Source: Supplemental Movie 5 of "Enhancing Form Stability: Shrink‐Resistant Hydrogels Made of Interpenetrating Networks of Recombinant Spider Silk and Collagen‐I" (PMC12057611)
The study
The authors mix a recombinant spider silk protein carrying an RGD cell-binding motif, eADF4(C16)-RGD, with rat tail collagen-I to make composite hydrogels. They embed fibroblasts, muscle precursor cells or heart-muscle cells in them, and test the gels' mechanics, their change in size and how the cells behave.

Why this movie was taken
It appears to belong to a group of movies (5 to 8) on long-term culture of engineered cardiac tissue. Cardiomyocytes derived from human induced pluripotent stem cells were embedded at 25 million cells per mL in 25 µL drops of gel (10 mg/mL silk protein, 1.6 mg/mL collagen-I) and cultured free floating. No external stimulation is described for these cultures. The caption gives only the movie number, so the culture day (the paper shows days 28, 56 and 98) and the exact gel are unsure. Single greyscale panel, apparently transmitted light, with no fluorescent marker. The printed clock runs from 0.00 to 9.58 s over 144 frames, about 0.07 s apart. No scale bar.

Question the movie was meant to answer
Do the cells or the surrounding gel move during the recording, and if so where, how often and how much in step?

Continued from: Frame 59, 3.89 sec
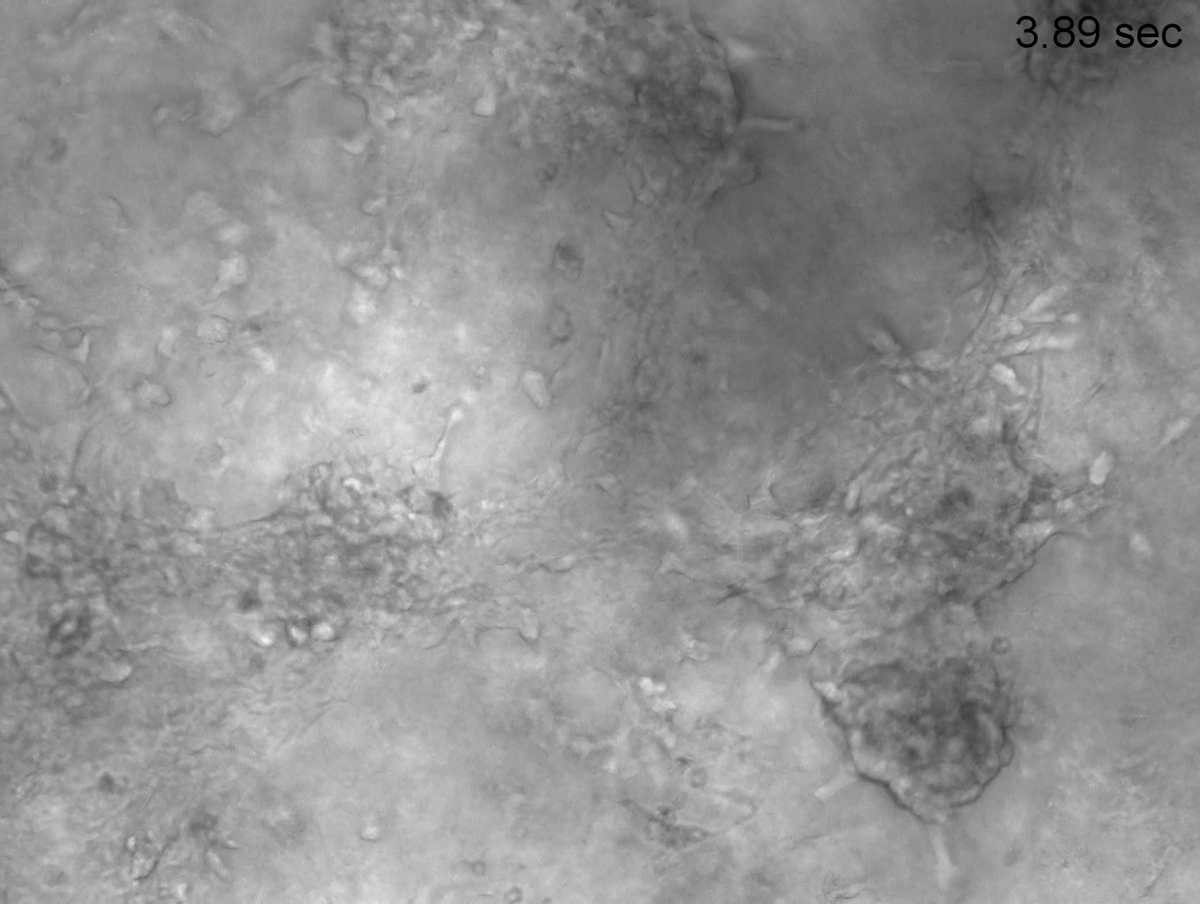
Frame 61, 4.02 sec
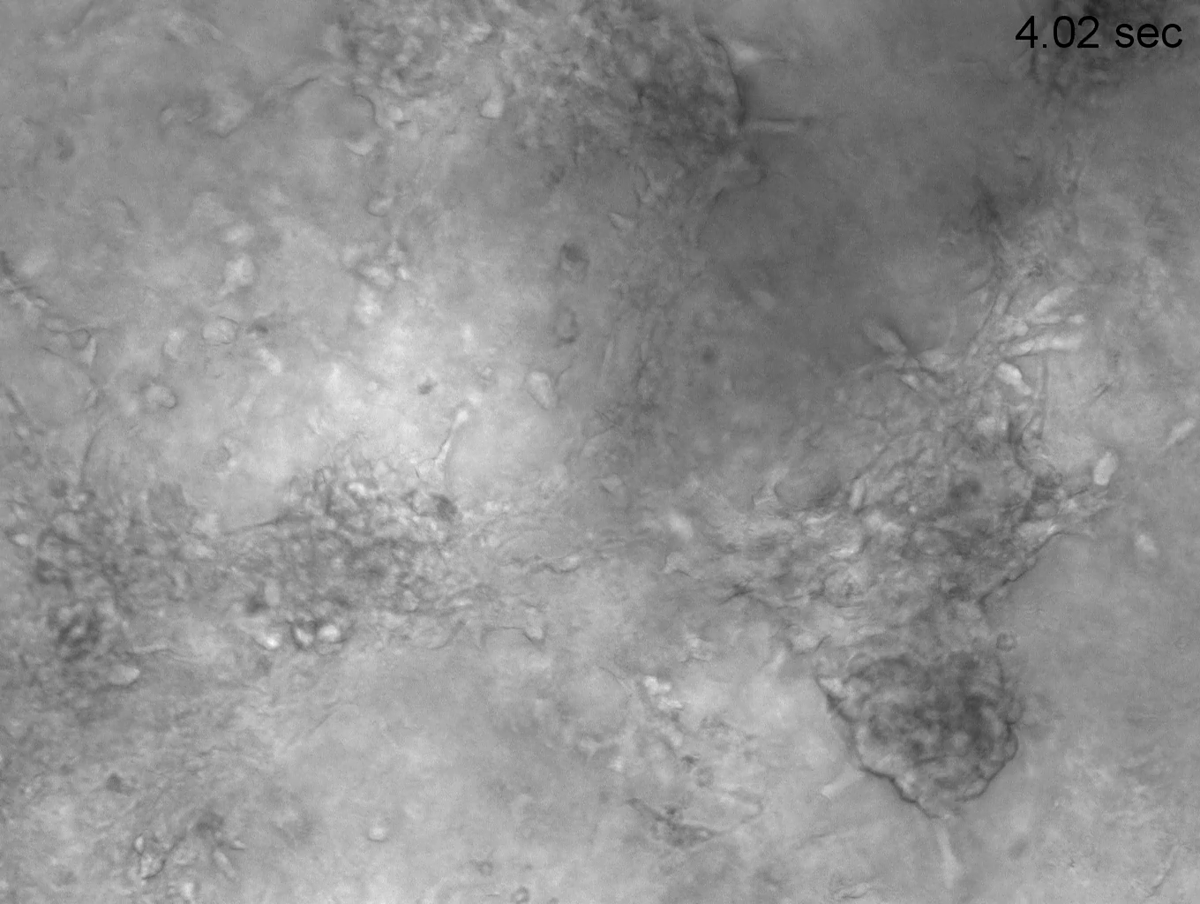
The second contraction is strengthening, and the tissue is now being strained and carried at the same time. The compact aggregate's free border moves another sixth of a cell width toward the larger cell mass, while the aggregate shifts sideways and its internal texture changes. The neck between the two keeps losing area, so the pull on the aggregate has not ended.

Clusters and isolated cells slide in one direction at a steady pace through this 0.13 s. The outermost of the clusters opposite moves about twice as far as the larger mass and has lost about a tenth of its area, so deformation continues on top of the shared displacement.

The aggregate's approach again started about 0.1 s before most cells began their common slide, as in the first beat. Its recurrence makes random drift of the floating construct unlikely and suggests that contracting clusters load the silk-collagen network, which then moves the embedded cells. This is still shortening; no region has begun to recoil.

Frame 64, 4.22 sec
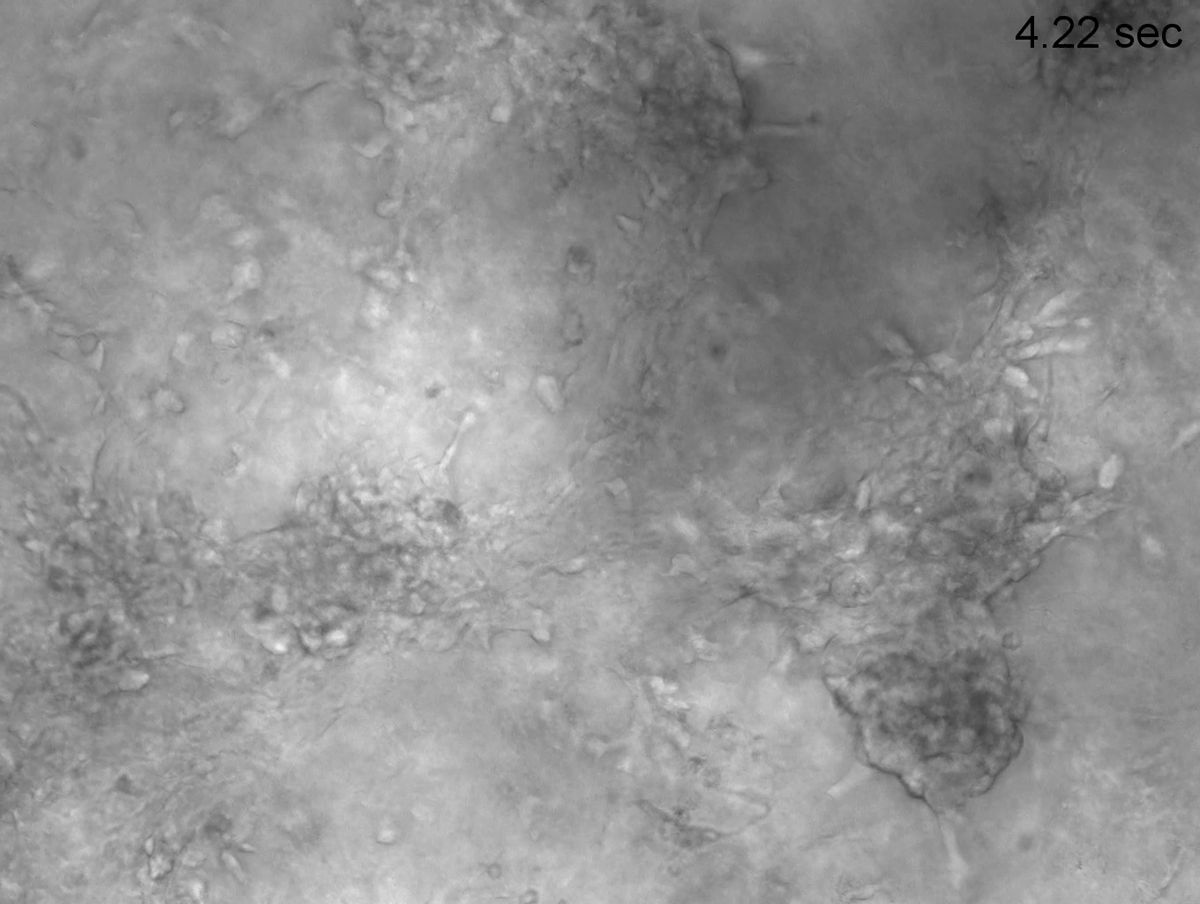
The tissue is in the later part of its second contraction and is still shortening. Clusters and isolated cells slide smoothly, a little less in each step. The slide is uneven: the outermost of the clusters opposite travels about twice as far as the larger cell mass, so the space between them narrows.

The compact aggregate draws still closer to the mass while it is carried along, and the neck of cells joining them has lost more than a tenth of its area. Myosin in the mass, the neck and the clusters opposite is probably still bearing tension, and the aggregate mostly follows.

The gel behaves as a soft, connected material. It carries isolated cells with it and stretches by a few percent beside some condensing clusters, instead of moving as one rigid body. The sequence so far repeats the first beat, with local shortening continuing while the whole tissue is displaced.

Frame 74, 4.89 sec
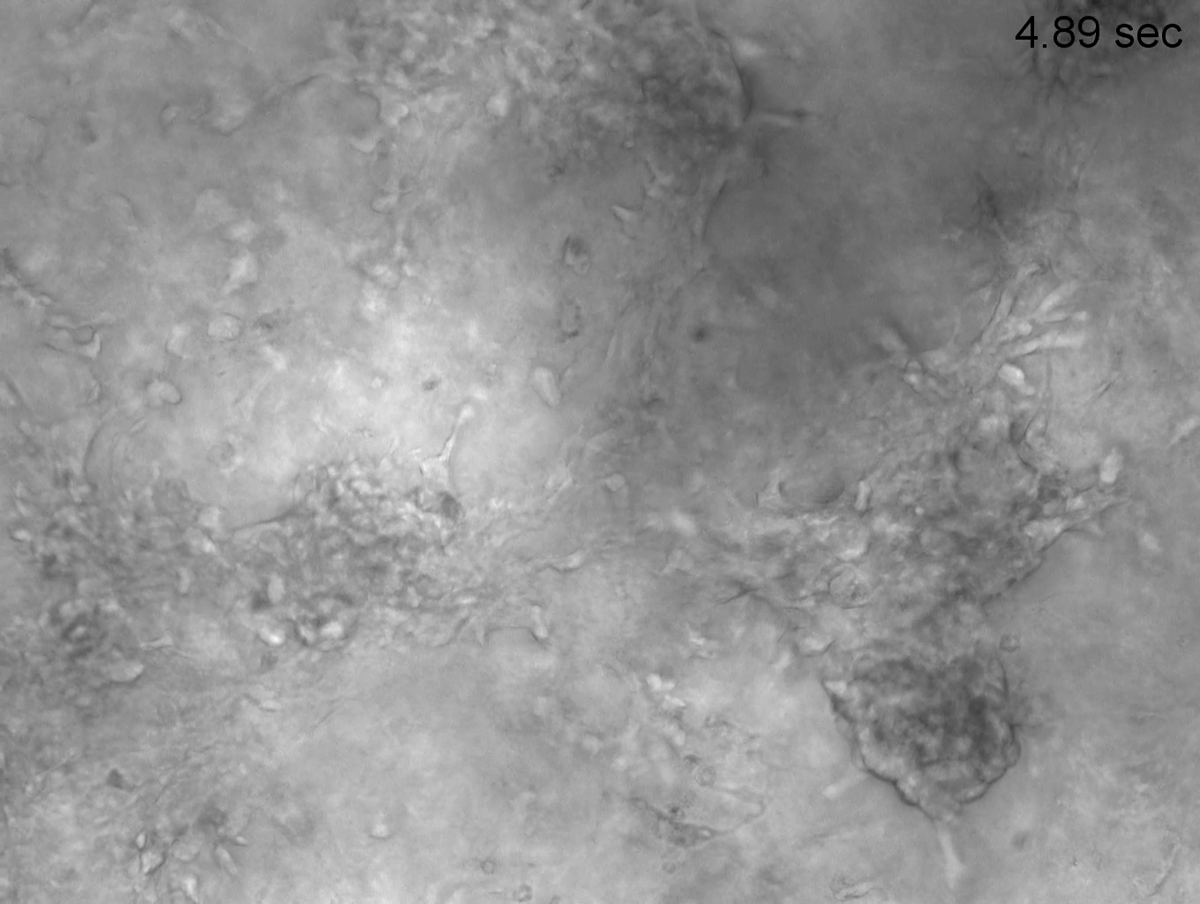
The tissue reaches the peak of its second contraction at about 4.4 s and then starts to relax. Movement slows to a turnaround between about 4.36 and 4.5 s, roughly 0.8 s after onset. Clusters, isolated cells and gel then reverse and return quickly from about 4.69 s, so little net displacement between 4.22 and 4.69 s does not mean that the tissue stood still.

By 4.89 s the clusters opposite have regained more than half of their lost area. The compact aggregate's free border has moved back from the larger cell mass and covers more of the anchoring process, while its body is still partly compressed. The clusters opposite again release slightly ahead of the aggregate.

The return retraces the outward path and follows the same course as the movement from 1.6 to 1.9 s. It therefore looks like relaxation, with calcium probably falling and the strained silk-collagen network restoring cell positions, rather than a new contraction.

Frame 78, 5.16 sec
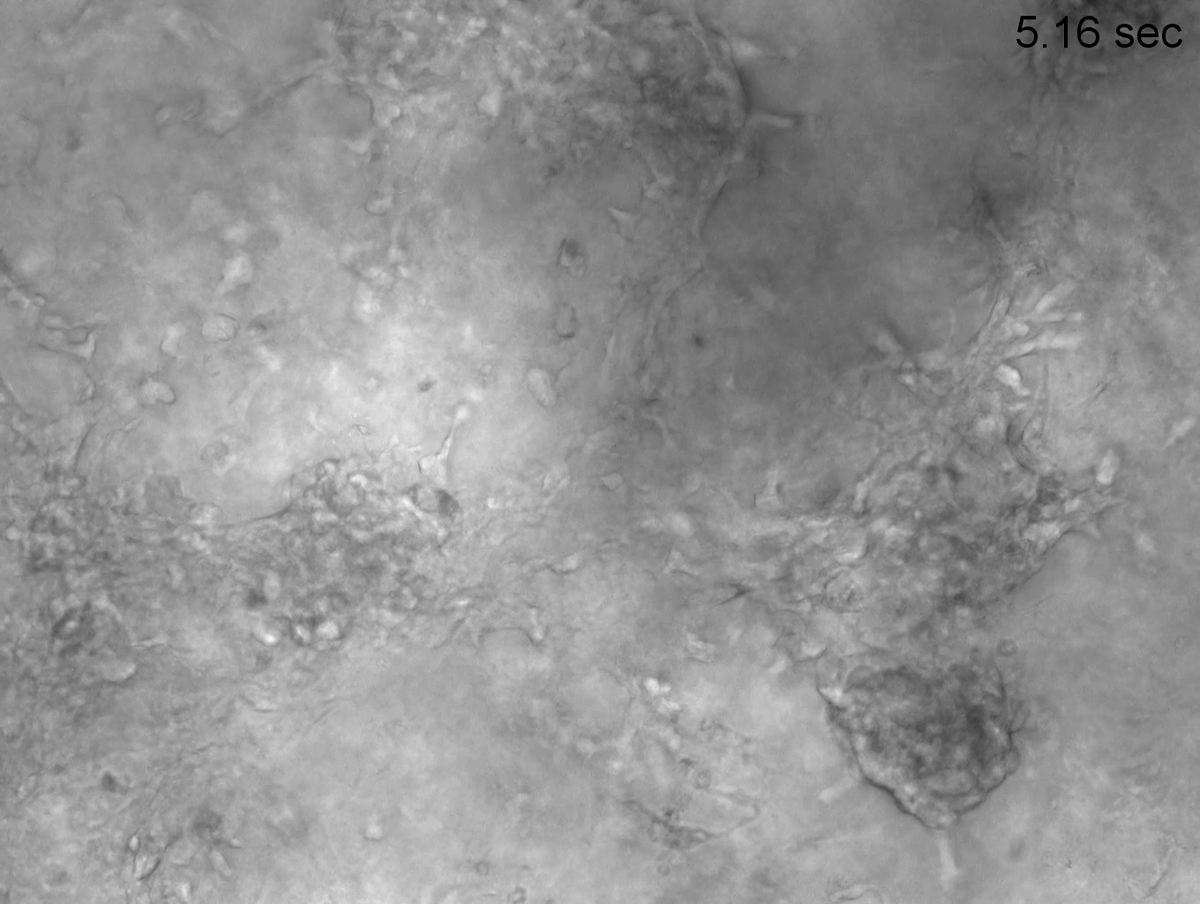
The tissue continues to relax from its second contraction. The compact aggregate's free border moves back from the larger cell mass, mostly by about 5.03 s, and its upper margin follows and becomes more distinct as cells probably tilt back through the focal plane. The neck of cells between them regains most of its length.

Clusters and isolated cells slide back together, opposite to the outward slide near 4.1 s, with the clusters opposite covering the greatest distance. By 5.16 s those clusters have recovered most of their area, while the aggregate still keeps about a third of its smaller compression. Release therefore passes across the tissue over about 0.3 s, as it did in the first cycle.

Recoil of loaded silk-collagen after cross-bridge detachment explains both the direction and the slowing. The two cycles seen so far share the same form: slow shortening, a short turnaround, fast release and a slow tail.

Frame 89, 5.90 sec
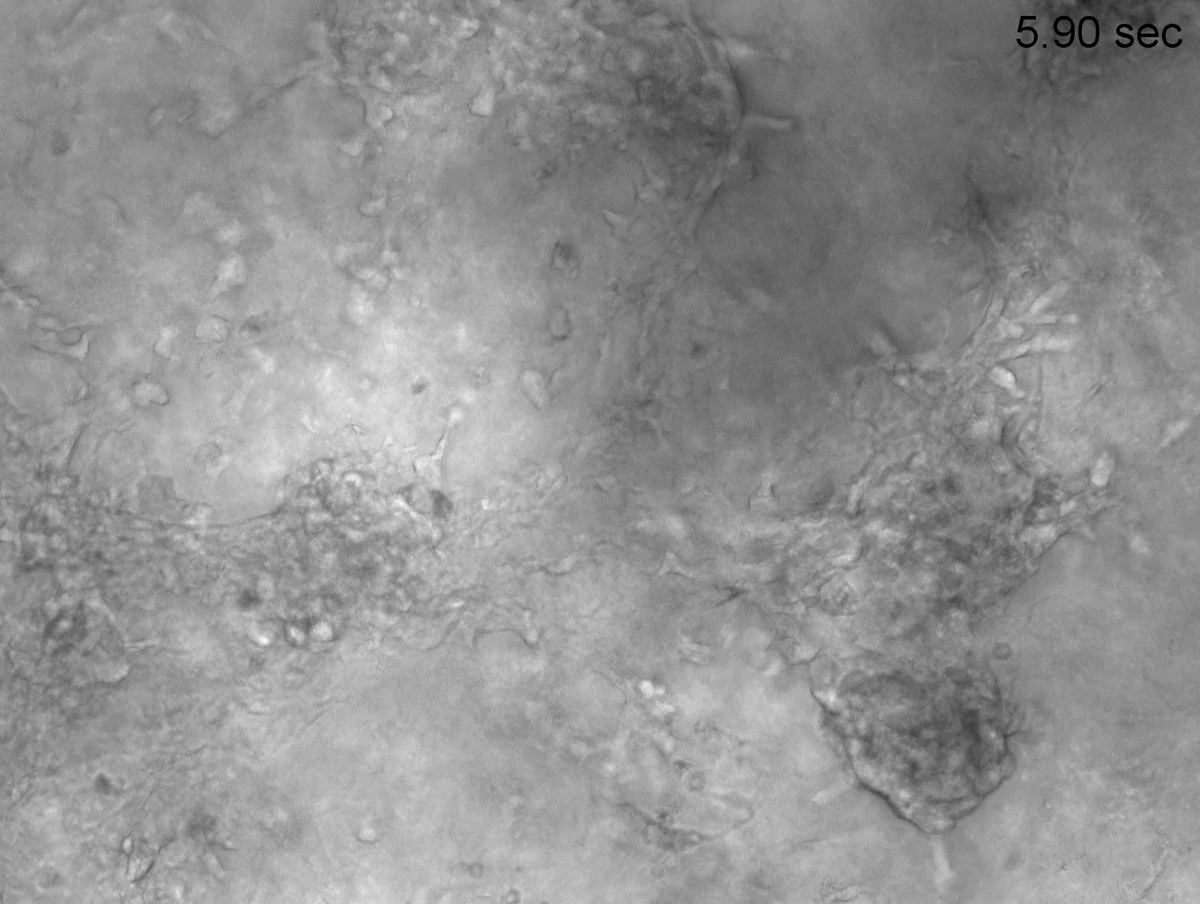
The tissue moves through the slow tail of its second relaxation. Clusters, isolated cells and gel creep back as one body, fastest before about 5.4 s, and have only a small fraction of a cell width left to travel by 5.90 s. The decay is smooth and almost the same everywhere, as expected when strain dissipates in the silk-collagen network against fluid drag. No new contraction is evident.

The compact aggregate keeps its extended position, with its free border moving only slightly farther from the larger cell mass. Local area has almost fully recovered in every cluster, so active tension is probably gone.

Two contractions have now been seen, with onsets near 0.65 and 3.65 s. Each kept the tissue more than half shortened for about 0.9 s. Long action potentials, slow calcium removal or a viscous load could explain that length. If the interval of about 3.0 s repeats, the next onset should come near 6.65 s.

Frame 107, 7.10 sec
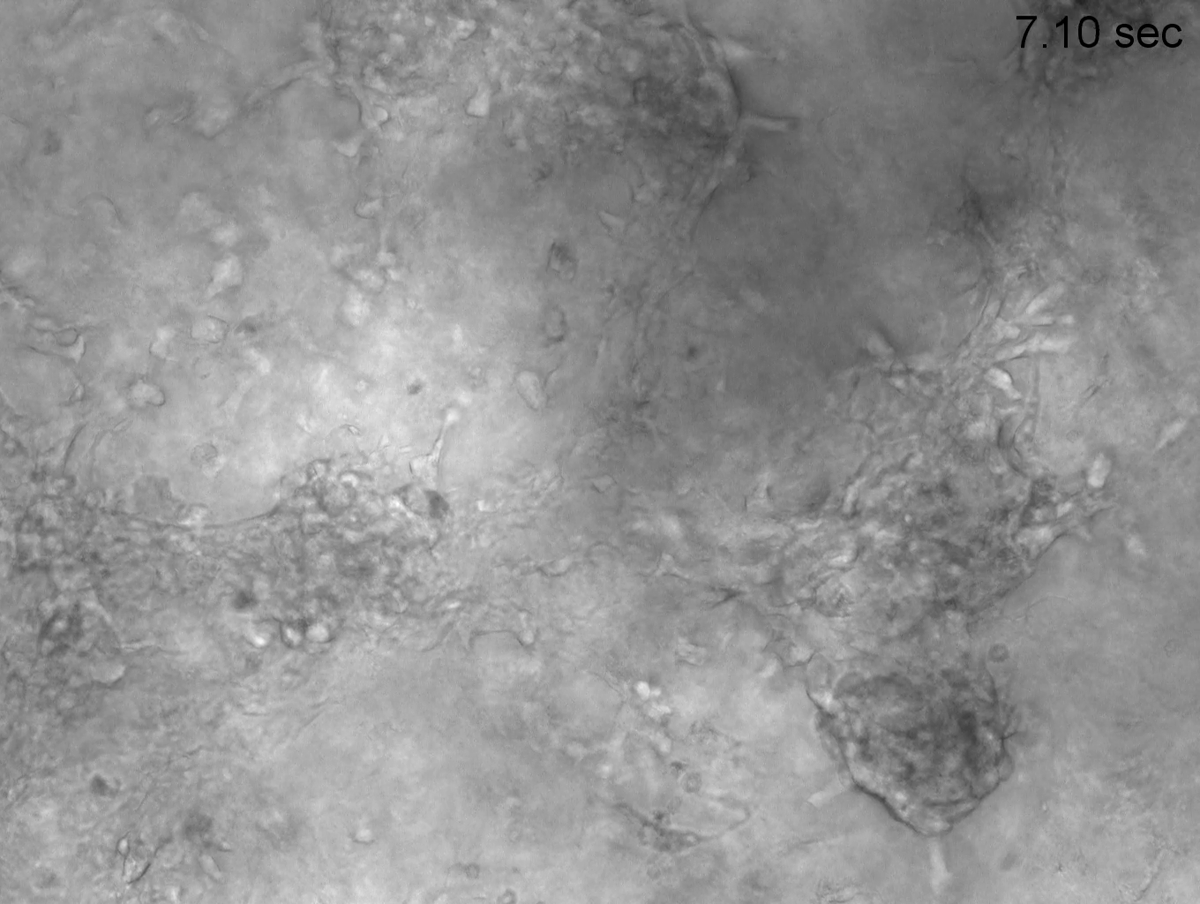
The tissue stays relaxed, with no clear contraction by 7.10 s. The compact aggregate holds its extended position and hardly changes in texture. Clusters, isolated cells and gel creep together by about a tenth of a cell width, at a low and steady speed, carrying them back to their starting places and slightly past them. Late recoil of the silk-collagen network or drift of the floating construct explains this better than a beat, because no cluster loses area.

The onset that a repeat of the first interval would place near 6.65 s does not appear, so the second interval is longer than the first. Cycle length can vary in unpaced cardiomyocytes because membranes drift to threshold at different speeds. Stem-cell-derived cardiomyocytes often have very little of the inward-rectifier current that stabilises resting potential [PMC4315032], although engineered heart tissue from some lines has near-native amounts [PMC5918194]. Voltage and calcium are not visible here, so the cause of the delay remains a guess.

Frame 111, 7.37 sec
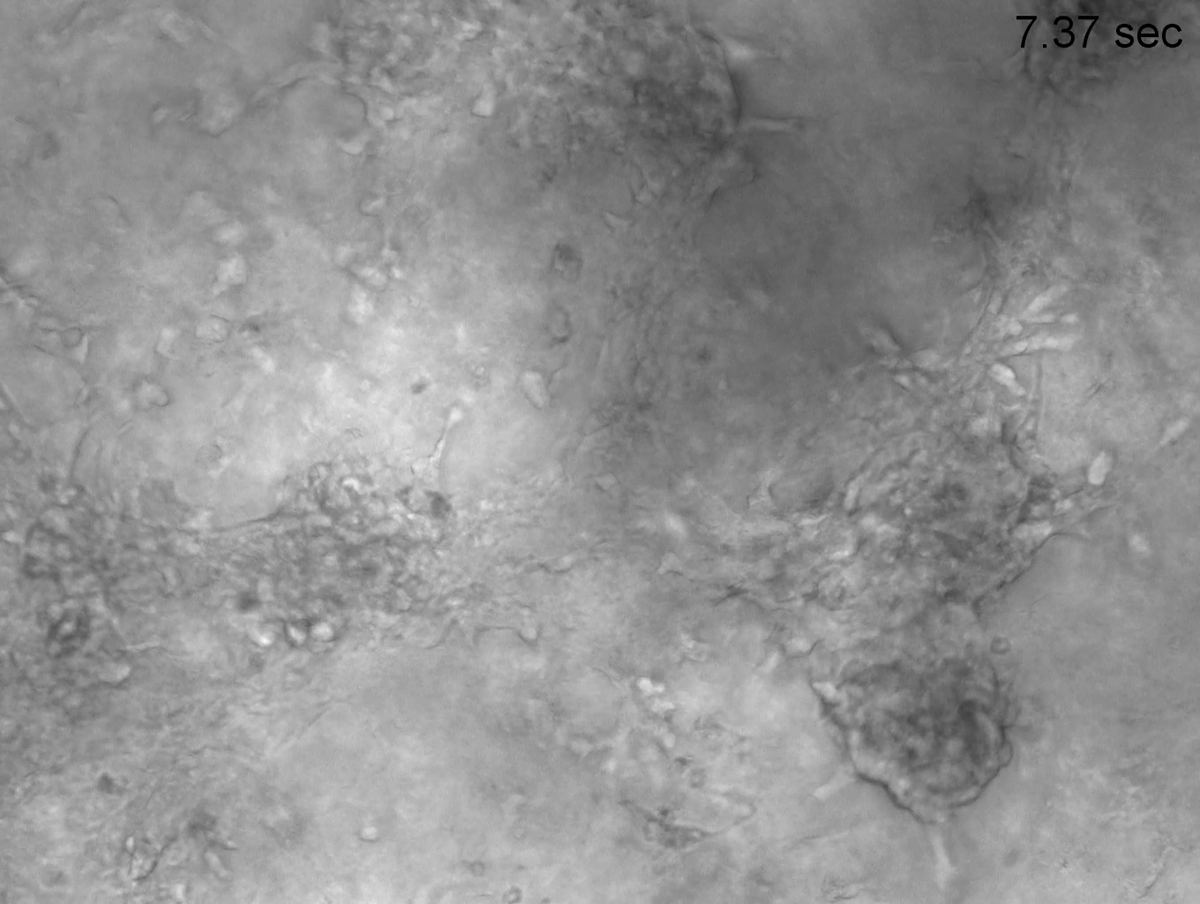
The tissue starts its third contraction at about 7.15 s. From then the compact aggregate is drawn steadily toward the larger cell mass, exposing more of the anchoring process. Its interior loses sharpness, probably as it tilts or moves in depth. A rounded cell lying in the gel beside it is drawn the same way, so the matrix probably carries this pull.

The larger mass and the clusters opposite begin to lose area at almost the same time, by 7.17 to 7.24 s, and the compression of the neck and aggregate follows within about 0.1 s. The aggregate is again mainly pulled by its neighbours. The common sideways slide appears mostly after 7.30 s, as in the earlier beats.

Onsets near 0.65, 3.65 and 7.15 s give intervals of about 3.0 and 3.5 s: slow, moderately variable, unpaced beating. If this beat follows the first two, shortening should peak near 7.9 s and release should begin shortly after 8.0 s.

